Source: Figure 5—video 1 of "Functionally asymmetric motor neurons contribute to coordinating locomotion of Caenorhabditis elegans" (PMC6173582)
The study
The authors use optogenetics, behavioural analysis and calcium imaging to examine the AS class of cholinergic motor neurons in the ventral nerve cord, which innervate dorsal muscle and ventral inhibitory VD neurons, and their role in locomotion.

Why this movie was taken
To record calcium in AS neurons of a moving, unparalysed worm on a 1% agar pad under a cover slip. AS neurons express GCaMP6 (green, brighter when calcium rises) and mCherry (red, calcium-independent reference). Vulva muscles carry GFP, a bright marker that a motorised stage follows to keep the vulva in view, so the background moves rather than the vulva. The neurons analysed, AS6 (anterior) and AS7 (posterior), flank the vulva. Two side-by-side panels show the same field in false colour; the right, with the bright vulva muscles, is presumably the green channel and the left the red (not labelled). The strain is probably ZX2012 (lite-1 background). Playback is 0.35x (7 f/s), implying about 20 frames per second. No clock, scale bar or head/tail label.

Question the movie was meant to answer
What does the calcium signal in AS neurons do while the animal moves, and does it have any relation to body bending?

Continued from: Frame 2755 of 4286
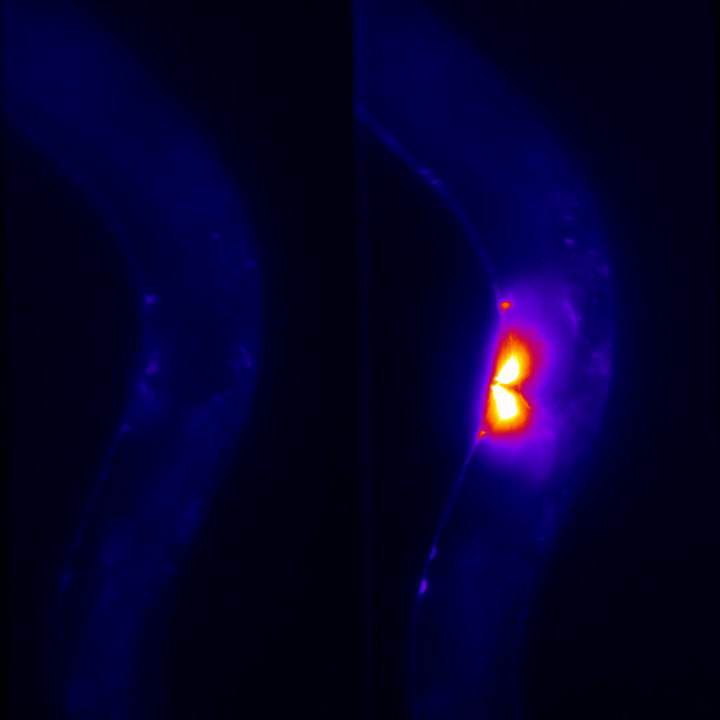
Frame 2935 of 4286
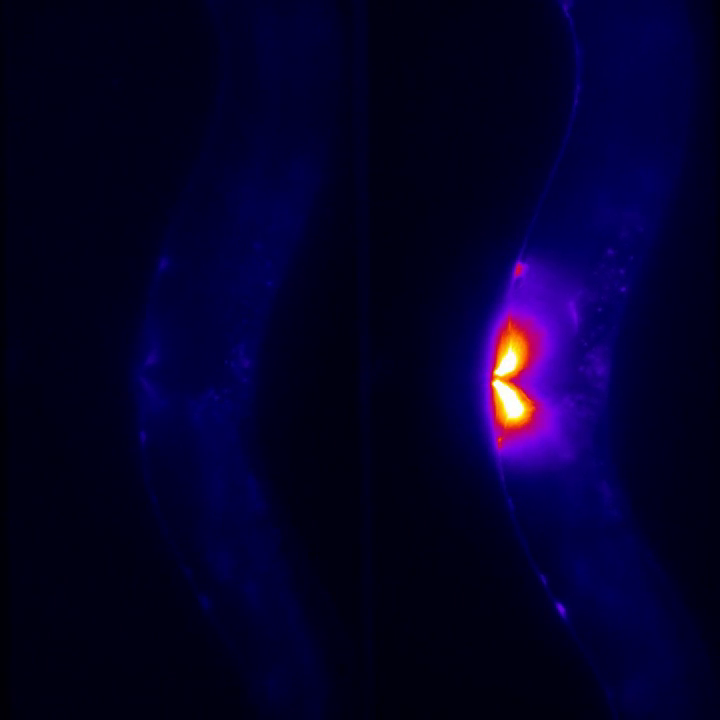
The worm continues its reversal, then comes almost to a halt and begins to turn back. For about 6 s, at 20 frames per second, the ventral bend runs past probable AS6 into the upper body, and the dorsal bend from the tail side reaches the vulva and just behind it. The wave slows, stands almost still for roughly 2–3 s, and in the last second the uppermost ventral bend deepens again as slight forward travel starts. The backward command has probably weakened.

The ventral cord lengthens as ventral muscle relaxes, carrying AS6 nearly 40% farther from the vulva. AS6 gains about a tenth in GCaMP while the wave moves, then dims by about a quarter and blurs within about 1.5 s around the restart. Its mCherry gains and weakens in the same order, so focus is likelier than calcium alone. The lower pair stays nearly level. Neither the dorsal bend's arrival nor the stop produces a GCaMP rise that mCherry does not share, so reversed travel does not reveal the predicted dorsal-bend activation.

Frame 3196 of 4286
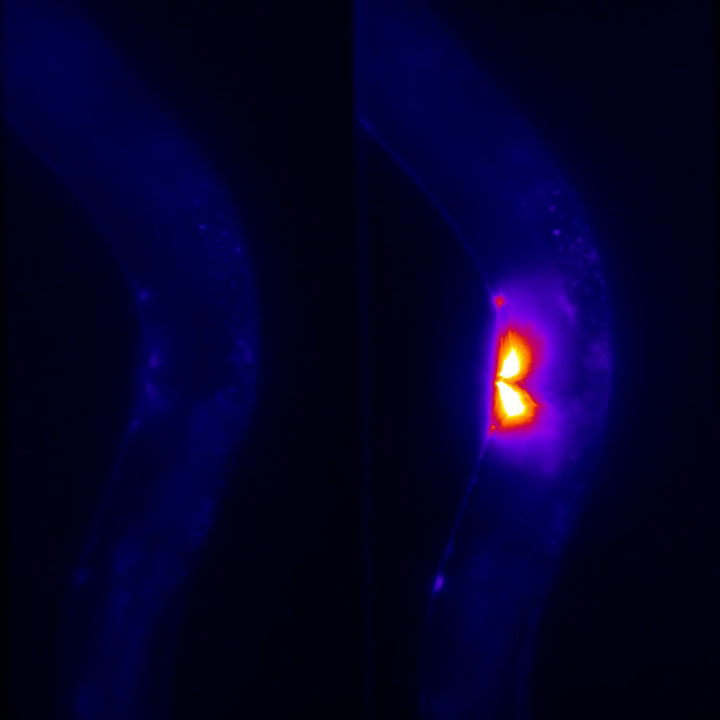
The worm is back in forward crawling, so command has probably passed from AVA to AVB. The slight travel at the end of the pause was indeed the restart. The upper-body ventral bend runs down to probable AS6 and the vulva, while the dorsal bend moves from the vulva to the lower pair of somata. Most of this travel takes about 6 s at 20 frames per second, then the wave slows over the following 5 s or so. Ventral muscle shortens, drawing AS6 about 30% closer to the vulva.

AS6 dims a little further at first, regains about a tenth of its GCaMP signal as the ventral bend approaches, then weakens again, ending slightly below its level at the pause. Its mCherry follows the same course, so focus is the likelier cause, though a small calcium rise is possible. The posterior vulval soma fades in mCherry as well as GCaMP, again suggesting defocus. The lower pair lies in the dorsal bend without a GCaMP rise, so resuming forward movement produces no large visible calcium event.

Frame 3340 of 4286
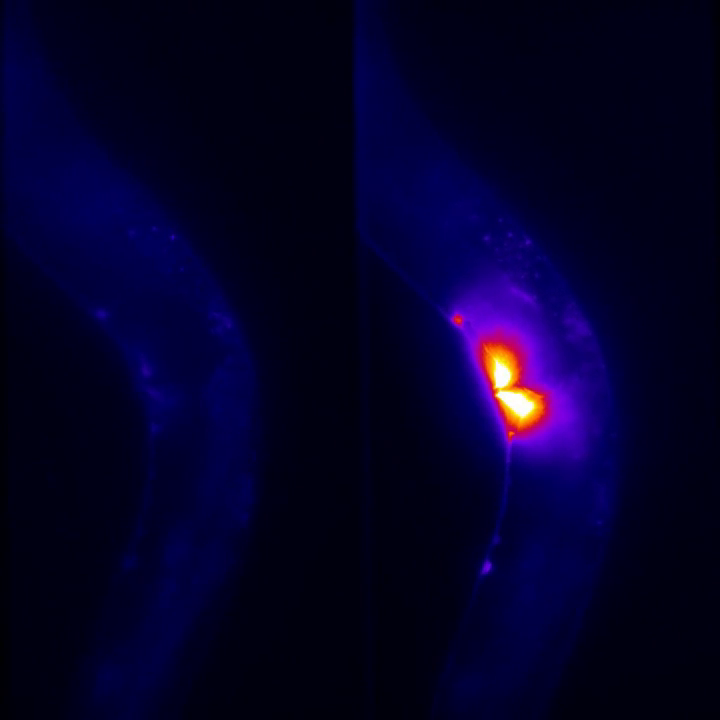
The worm keeps crawling forward, and the slowing in the last note did not become another stop. Over about 7 s at 20 frames per second, the ventral bend moves gradually from probable AS6 through the vulva toward the lower pair of somata. Ventral muscle behind the vulva shortens and draws that pair about 15% closer. In the upper body the cord straightens, and a dorsal bend enters at the top. AS6 hardly changes its distance from the vulva, because its segment was already shortened.

AS6 gains somewhat more than a tenth in GCaMP as the ventral bend leaves, and its mCherry ends slightly higher too. The brighter lower soma also gains about 15%, with a similar rise in mCherry. The posterior vulval soma gains about a quarter at its GCaMP peak while its faint mCherry shows no net change; muscle glare shifting under it, or calcium, could do this. These modest gains repeat what happened in the same bend phase before the reversal, so the forward motor pattern has recovered, and so has the small rise that accompanies a ventral bend.

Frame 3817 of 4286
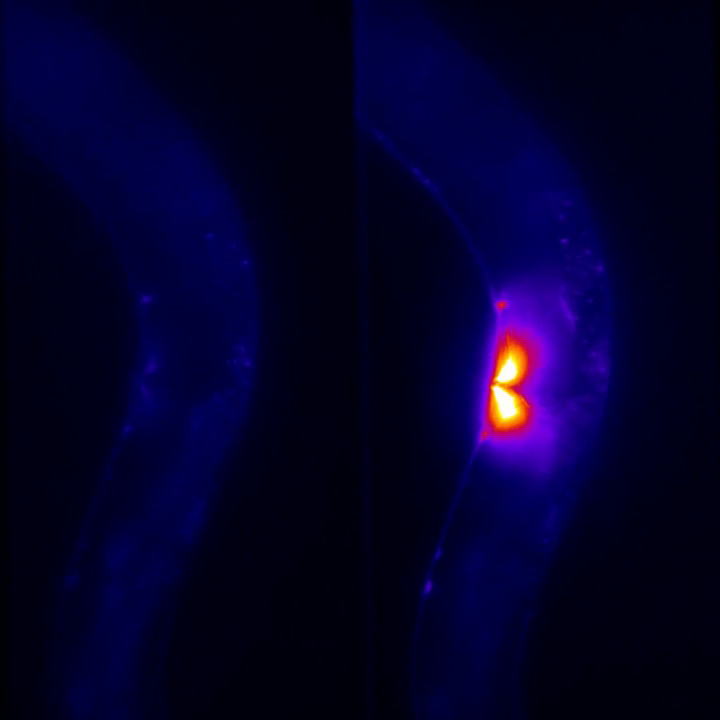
The worm reverses a second time, so command has probably switched from AVB back to AVA. Forward travel first slows. Over about 13 s, at 20 frames per second, the ventral bend creeps past the vulva to the lower pair of somata, and then stands almost still for about 4 s while a dorsal bend deepens in the upper body. The wave then retraces its path within about 7 s, returning the ventral bend to probable AS6 and the body ahead of it as a dorsal bend enters from the tail side.

AS6 moves nearly 30% farther from the vulva and back. Its GCaMP rises by about 15% before the stall while its mCherry rises much more, so the ratio falls and sharper focus is the likely cause. As the wave turns back, AS6 loses about a quarter of its GCaMP, most of it within 2–3 s, and the brighter lower soma about 40%. Their mCherry falls together with them by a similar or larger share, and the posterior vulval soma fades in both channels. This repeats the sudden dimming at the first reversal, again in all three cells and both reporters. A shift of focus or a roll of the body at each switch explains it better than a shared calcium fall.

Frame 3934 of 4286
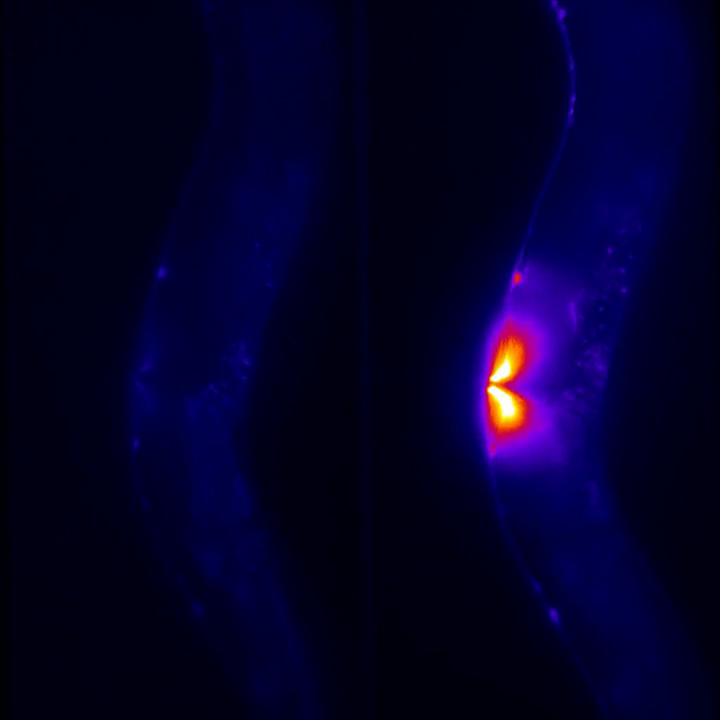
The worm keeps crawling backward, so the AVA-driven command has probably outlasted the switch. Over about 6 s at 20 frames per second, the ventral bend leaves probable AS6 and runs into the upper body, while the dorsal bend from the tail side reaches the vulva. Progress is a little uneven, but there is no lasting halt like the one in the first reversal. As dorsal muscle shortens, the ventral cord lengthens, carrying AS6 about 30% and the lower pair about 10% farther from the vulva.

AS6 dips by about 15% at its GCaMP peak midway and then recovers to above its starting level as the dorsal bend approaches. Its mCherry dips and recovers in step, so the ratio does not rise and clearer focus explains the recovery. The fall at the reversal was therefore not sustained, and no calcium rise near the dorsal bend is shown. The brighter lower soma stays nearly level. The posterior vulval soma remains hard to separate from muscle GFP in GCaMP, while its mCherry persists.

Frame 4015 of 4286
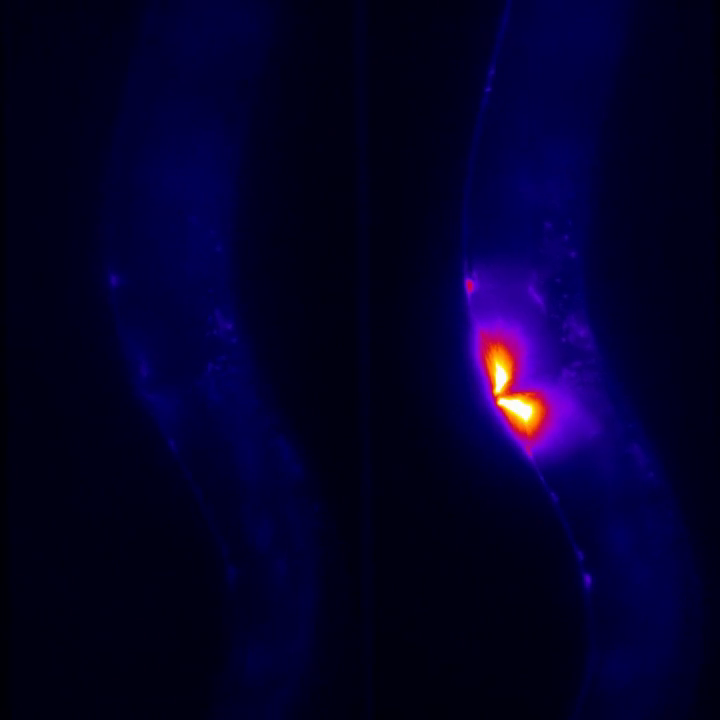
The worm sustains its reversal, so the AVA-driven command probably remains in control. Over about 4 s at 20 frames per second, the dorsal bend moves steadily from the vulva to probable AS6 and just ahead of it, pushing the previous ventral bend out of the upper body. A new ventral bend enters from the tail side near the lower pair of somata, where ventral muscle shortens and draws the pair about 12% closer to the vulva. A backward cycle is thus nearly complete in roughly 18 s, quicker than the earlier forward cycles of about 23–34 s.

AS6 now lies in the dorsal bend, yet its GCaMP does not rise; it dims by about a tenth as the spot broadens, and its mCherry softens equally. The brighter lower soma keeps a similar GCaMP signal as the ventral bend approaches, and the posterior vulval soma loses mCherry with little change in its weak GCaMP spot, pointing to focus or rotation.

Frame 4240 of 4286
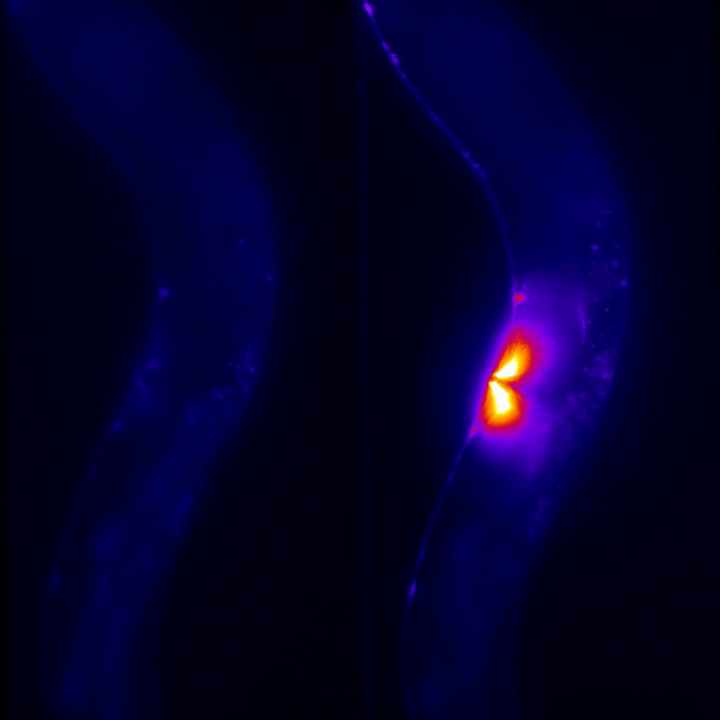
The worm completes a full backward cycle, so the AVA-driven command probably still holds. Over about 11 s at 20 frames per second, the ventral bend travels steadily from the lower pair of somata through the vulva to probable AS6, while the next dorsal bend begins to enter from the tail side. Ventral muscle shortens in the same order: the lower pair is first drawn nearly 20% closer to the vulva, then released and stretched past its starting distance, as AS6 ends about 25% closer. The last comparable ventral bend was about 20 s ago, still quicker than most forward cycles. More anterior somata, possibly including AS5, enter view as the upper body curves.

AS6 passes from a dorsal to a ventral bend with a modest GCaMP rise and return: its peak gains about a fifth while the ventral bend crosses the vulva, then falls back. Its mCherry rises and falls by more, so the ratio stays nearly level and shape or focus is the likely cause. The posterior vulval soma is also clearest as the ventral bend passes, in both channels, then merges again with muscle GFP. Sustained backward crawling therefore shows a small signal swing with the bend, as forward crawling did, but no GCaMP rise beyond the reference in AS6.

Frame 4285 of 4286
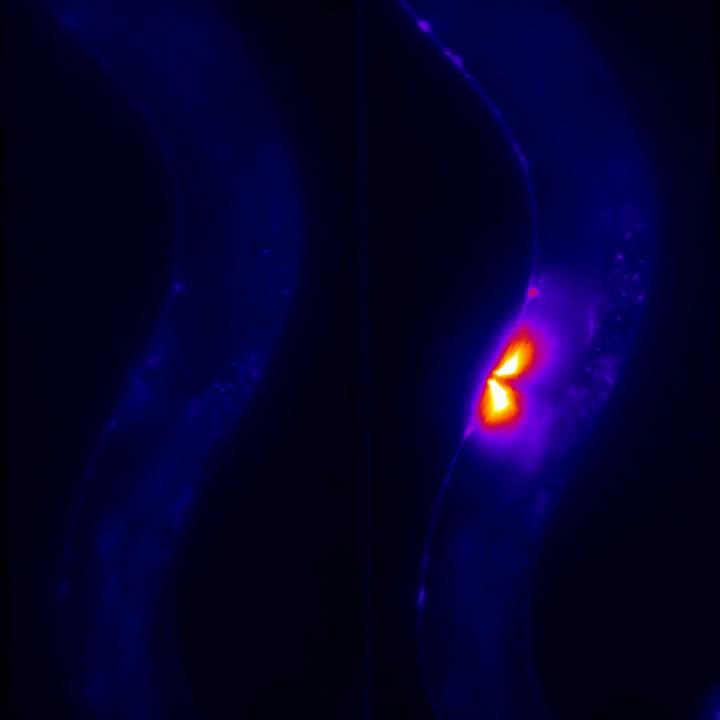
The worm is still crawling backward as the recording ends, so the AVA-driven command probably holds. Over about 2 s at 20 frames per second, the ventral bend moves steadily from probable AS6 into the body ahead of it. Ventral muscle there shortens, drawing the uppermost soma about 11% closer to AS6, while the cord between AS6 and the vulva lengthens by about 10%. Behind, the next dorsal bend deepens around the lower pair of somata, whose distance from the vulva barely changes.

AS6 leaves the deepest part of the ventral bend with slightly weaker GCaMP and mCherry, so no calcium rise appears. The posterior vulval soma fades in both channels, pointing to focus or rotation. Across the movie, the GCaMP signal of AS6 and the brighter lower soma tends to rise with ventral bends and fall with dorsal bends, most clearly in forward crawling. The mCherry in AS6 rises and falls nearly in parallel. Bend-locked signal is therefore clear, but bend-locked calcium is not: shape, focus and body rotation change with the same bends.

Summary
AS motor neurons excite dorsal muscle and ventral inhibitory VD neurons, so their activity should favour dorsal bending. The worm passes alternating ventral and dorsal bends along its body while GCaMP6 and mCherry report on AS somata near the vulva. Times assume 20 frames per second.

From 0 to about 131 s, bends travel from the upper body through the vulva, with 34, 29, 23 and 24 s between ventral bends, probably forward crawling under AVB. So long an unbroken run fits forward travel, since wild-type worms prefer continuous forward crawling with short reversals [PMC5780044]. At about 133 s the wave retraces its path, so AVA command probably takes over. It nearly halts at about 143–146 s, then runs forward again. It stalls at about 180 s, reverses at about 184 s and stays backward until 214 s, with cycles of about 19–20 s.

Each ventral bend shortens the cord and draws probable AS6 toward the vulva; each dorsal bend stretches it. Its GCaMP signal swings with this cycle, often by 20–50% at its peak, and mCherry swings almost equally.

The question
The movie answers this partly. In forward crawling, GCaMP in probable AS6 and the brighter lower soma is higher around ventral bends at the vulva (near frames 300, 874, 1550 and 2600) and lower around dorsal bends (near 600, 1300 and 2200). The soma at the posterior vulval edge does the same, though glare affects it most. This phase is opposite to the simple prediction. However, AS6 mCherry follows its GCaMP closely (correlation about 0.93), and in other moving worms calcium-insensitive GFP and RFP also fluctuate together as neurons move and deform [PMC9518861]. After allowing for mCherry, a residual of about 5–10% still tends to be higher with ventral bending, more clearly in the lower soma than in AS6; it is not consistent in backward crawling. A weak calcium rise with ventral bends is therefore possible, but faint mCherry and vulval GFP glare could produce it. Both reversals bring a sudden dimming, shared by all three cells and both reporters, so probably focus or body roll. In companion movies where AVA or AVB is driven by light, some bright spots along the AS-labelled cord brighten about two- to threefold, although no reference channel is shown there; no AS soma here shows a rise of that size independent of mCherry. Which posterior soma is AS7 stays unsettled.

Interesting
1. Bends travel about twice as fast, or more, in the reversals as in forward crawling, although cycle length differs less (about 19–20 s against 23–34 s). Forward and backward waves are driven by different oscillators, with A-type motor neurons sufficient for backward ones [PMC5780044], so a faster backward oscillator or stronger AVA drive could explain it. I am fairly sure of the timing but not the cause, since there are only two reversals. Measure many reversals, and repeat with AS neurons silenced.

2. Both reversals begin from almost the same posture: the wave has slowed, a ventral bend lies near the lower somata and a deep dorsal bend is in the upper body. Bend phase, perhaps through proprioception, could affect when command switches, or the cover slip may stall the worm. Two events make this a weak guess. Image AVA and AVB with curvature, and vary the resistance.

3. GCaMP at the peak of probable AS6 falls by about two thirds between frames 874 and 4281. Its mCherry halves, and the calcium-independent vulval GFP also dims steadily, so bleaching probably explains much of the loss. The AS6 ratio still ends about a quarter lower, which could be unequal bleaching or a falling calcium baseline. High confidence in the dimming, low in calcium. Compare with calcium-insensitive GFP in AS neurons under the same light.

